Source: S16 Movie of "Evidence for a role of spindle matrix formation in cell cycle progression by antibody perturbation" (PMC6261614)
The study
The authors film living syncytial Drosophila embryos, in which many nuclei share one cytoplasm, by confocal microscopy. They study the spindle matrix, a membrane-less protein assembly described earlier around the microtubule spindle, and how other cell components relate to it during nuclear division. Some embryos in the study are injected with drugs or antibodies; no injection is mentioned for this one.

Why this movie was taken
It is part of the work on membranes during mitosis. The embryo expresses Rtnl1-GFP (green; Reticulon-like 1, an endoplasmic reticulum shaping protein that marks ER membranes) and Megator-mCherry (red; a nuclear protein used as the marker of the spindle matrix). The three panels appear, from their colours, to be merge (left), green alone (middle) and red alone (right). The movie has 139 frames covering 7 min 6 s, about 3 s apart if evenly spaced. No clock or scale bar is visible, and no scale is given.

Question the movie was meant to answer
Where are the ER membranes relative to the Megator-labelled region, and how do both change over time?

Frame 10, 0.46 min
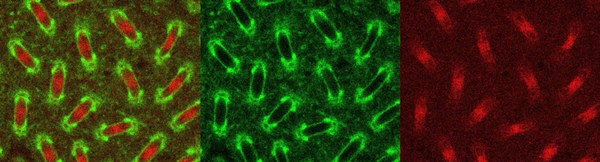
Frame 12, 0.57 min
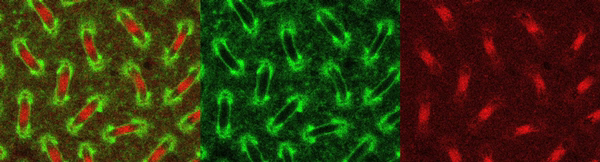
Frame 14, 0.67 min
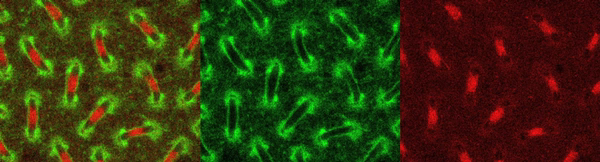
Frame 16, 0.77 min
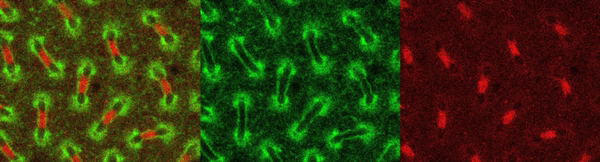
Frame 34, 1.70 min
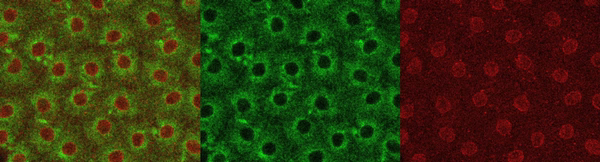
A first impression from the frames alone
ER sleeve becomes a ladder: several Rtnl1 rungs cut the Megator midzone into beads instead of a single central pinch. Frames show the nearly parallel flanks turning wavy, then Rtnl1 bars crossing the Megator block near its middle and dividing it into small segments (0.82-1.18 and 5.45-5.87 min). This happens at least as early as the necks around the daughters close. The background does not predict multiple internal partitions. Inference: the narrowing membrane sleeve may pearl like an unstable tube, or ER tubules may invade along gaps in the central spindle. The first predicts waviness and rung spacing that scale with sleeve width; the second predicts rungs where microtubules are missing. Recurrence in both cycles argues against chance.

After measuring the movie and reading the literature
Membrane bars cross the late fly spindle
As fly embryo nuclei separate, membrane bars appear across the tube joining each pair, usually one near each daughter and one in the middle, where the leftover spindle material also dips.

When nuclei of the fly syncytium separate, the ER that sheathed the spindle becomes a narrow sleeve between the daughters, and the spindle-matrix protein Megator shrinks to a block in its middle. The first reader saw the sleeve become a ladder cutting this block into beads.

What is untested comes first: no movie combines ER, tubulin and Megator, nothing here perturbs the bars, and without z-data I cannot prove that they cross the lumen.

The bars are real. They are absent in early anaphase, and later the midline ER exceeds its sides in 24 of 24 tracked spindles over two divisions. But the ladder is simpler than claimed. Bars cluster at the midline and near each daughter; interior bars average about one per spindle. Three bars occur in 14 of 16 spindles at frame 112 but only 2 of 8 at frame 22. The outer pair is best read as closing necks, and appears with the centre.

The Megator part is weaker. The midline falls below its sides in 8 of 8 and 11 of 16 spindles; Megator is lower at bars in 15 of 16 spindles of the second cycle, but 6 of 8 in the first, not significant. In the Megator/Tubulin embryo, which has no ER label, up to 21 of 28 spindles show a midline dip, which argues against bleed-through. With Pdi-GFP, 15 of 19 spindles have three bars at frame 94.

On mechanism, pearling is disfavoured but not excluded: spacing does not follow sleeve width, a weak test, while bar width is mixed evidence. For microtubule-poor entry, a tubulin dip precedes the central ER bar in 17 of 17 spindles with both onsets. Against it, that dip already exists earlier, its depth does not predict the ER (r=0.02), and it fills as the ER grows. ER rise precedes the Megator dip in 18 of 19 spindles with both onsets, but the thresholds favour that order. Cause remains open.

The source paper's Fig 9 shows no such bars, nor do Figs 3 and 4 or S2 and S3 Figs. The nearest paper, PMC6932760, already describes Rtnl1 'strings' and midbody staining; PMC4331435 reports ER invagination at the central spindle. What remains new is the counting, the matched Megator dip and the order of events, so this is a new case of a known kind.

S16 and S17 durations also appear swapped in the legends (inference). Three-colour z-imaging with central-spindle perturbation would decide.

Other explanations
1. Pearling of the narrowing sleeve, about 12%. FOR: sleeve narrows first (10.7 to about 7 px), flanks become beaded and brighten before the axis fills. AGAINST: spacing does not track sleeve width (Spearman -0.29, p=0.49, n=8; 0.22, p=0.42, n=16; low power, narrow range); bars occur at preferred places. Bar width is mixed evidence: wider than valleys in most frames (10.0 v 7.5 px, frame 20; 8.8 v 7.7, frame 113) but not in frames 18, 21, 109, 116-118 (e.g. 7.1 v 8.3, frame 117). Not excluded.
2. Overlying folds seen in projection, about 13%. FOR: no z data. AGAINST: Megator lower at bars in 21 of 24 spindles and dips at midline in S3.
3. Megator simply fades or leaves the midline, with no membrane role in its dip, about 30% as the account of the dip. FOR: overall Megator falls 122 to 50 (frames 17-23); tubulin dims there first in S3. AGAINST: in S16 the ER onset precedes the Megator dip in 7 of 8 (1 tie) and 11 of 11 spindles with both onsets; but thresholds differ and Megator starts peaked at the midline, which favours that order.
4. Bleed-through or detector competition, under 2%: the channels oppose each other, and S3 has no ER-GFP.
5. Drift or splice, under 2%: repeats in two cycles and another embryo.

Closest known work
PMC6932760 (opened), nearest: Rtnl1-GFP, same embryo stage; 'divided into the two daughter nuclei with a series of strings between them and bright staining at the midbody'; midbody Rtnl1 lacking after Binucleine 2 or Ciliobrevin D. Same: several ER elements plus a central one. Differs: no matrix marker, counts or positions. Its figures could not be viewed, so its movies may show the same bars.
PMC4331435 (opened): Pdi-GFP; telophase mid-zone ER peak, 'ER invagination at the central spindle', tubular-like midbody structure in 3D. Same: central bar. Differs: no three-place pattern, Megator or tubulin order.
PMC9671068 (opened): KDEL and Rtnl1; 'ER abscission at telophase', midbody ER, citing Bobinnec 2003 (not opened).
PMC6003134 (opened): S2-cell EM; short, often undulated ER along the anaphase spindle; no partitions in passages read.
PMC8129912 (opened): review; NE sealing in Drosophila cells from poles to midcell.
PMC2063818: not available.
Left as new: bar counts and positions, the matched Megator dip, and the tubulin-first order.

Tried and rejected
First bar count changed window size when daughter holes became detectable, giving false drops; redone with positions scaled to the daughters. Early maxima at frames 13 and 105 were noisy. Flank-to-bar prediction weak; spacing v width none. Tubulin dip depth v later ER: none (r=0.02). Shifted-position nulls are biased upward because they fall on the midzone peaks, so the per-spindle counts are preferred. S3 has duplicated frame pairs; counts use unique frames. One script failed. No scale, so no physical sizes.

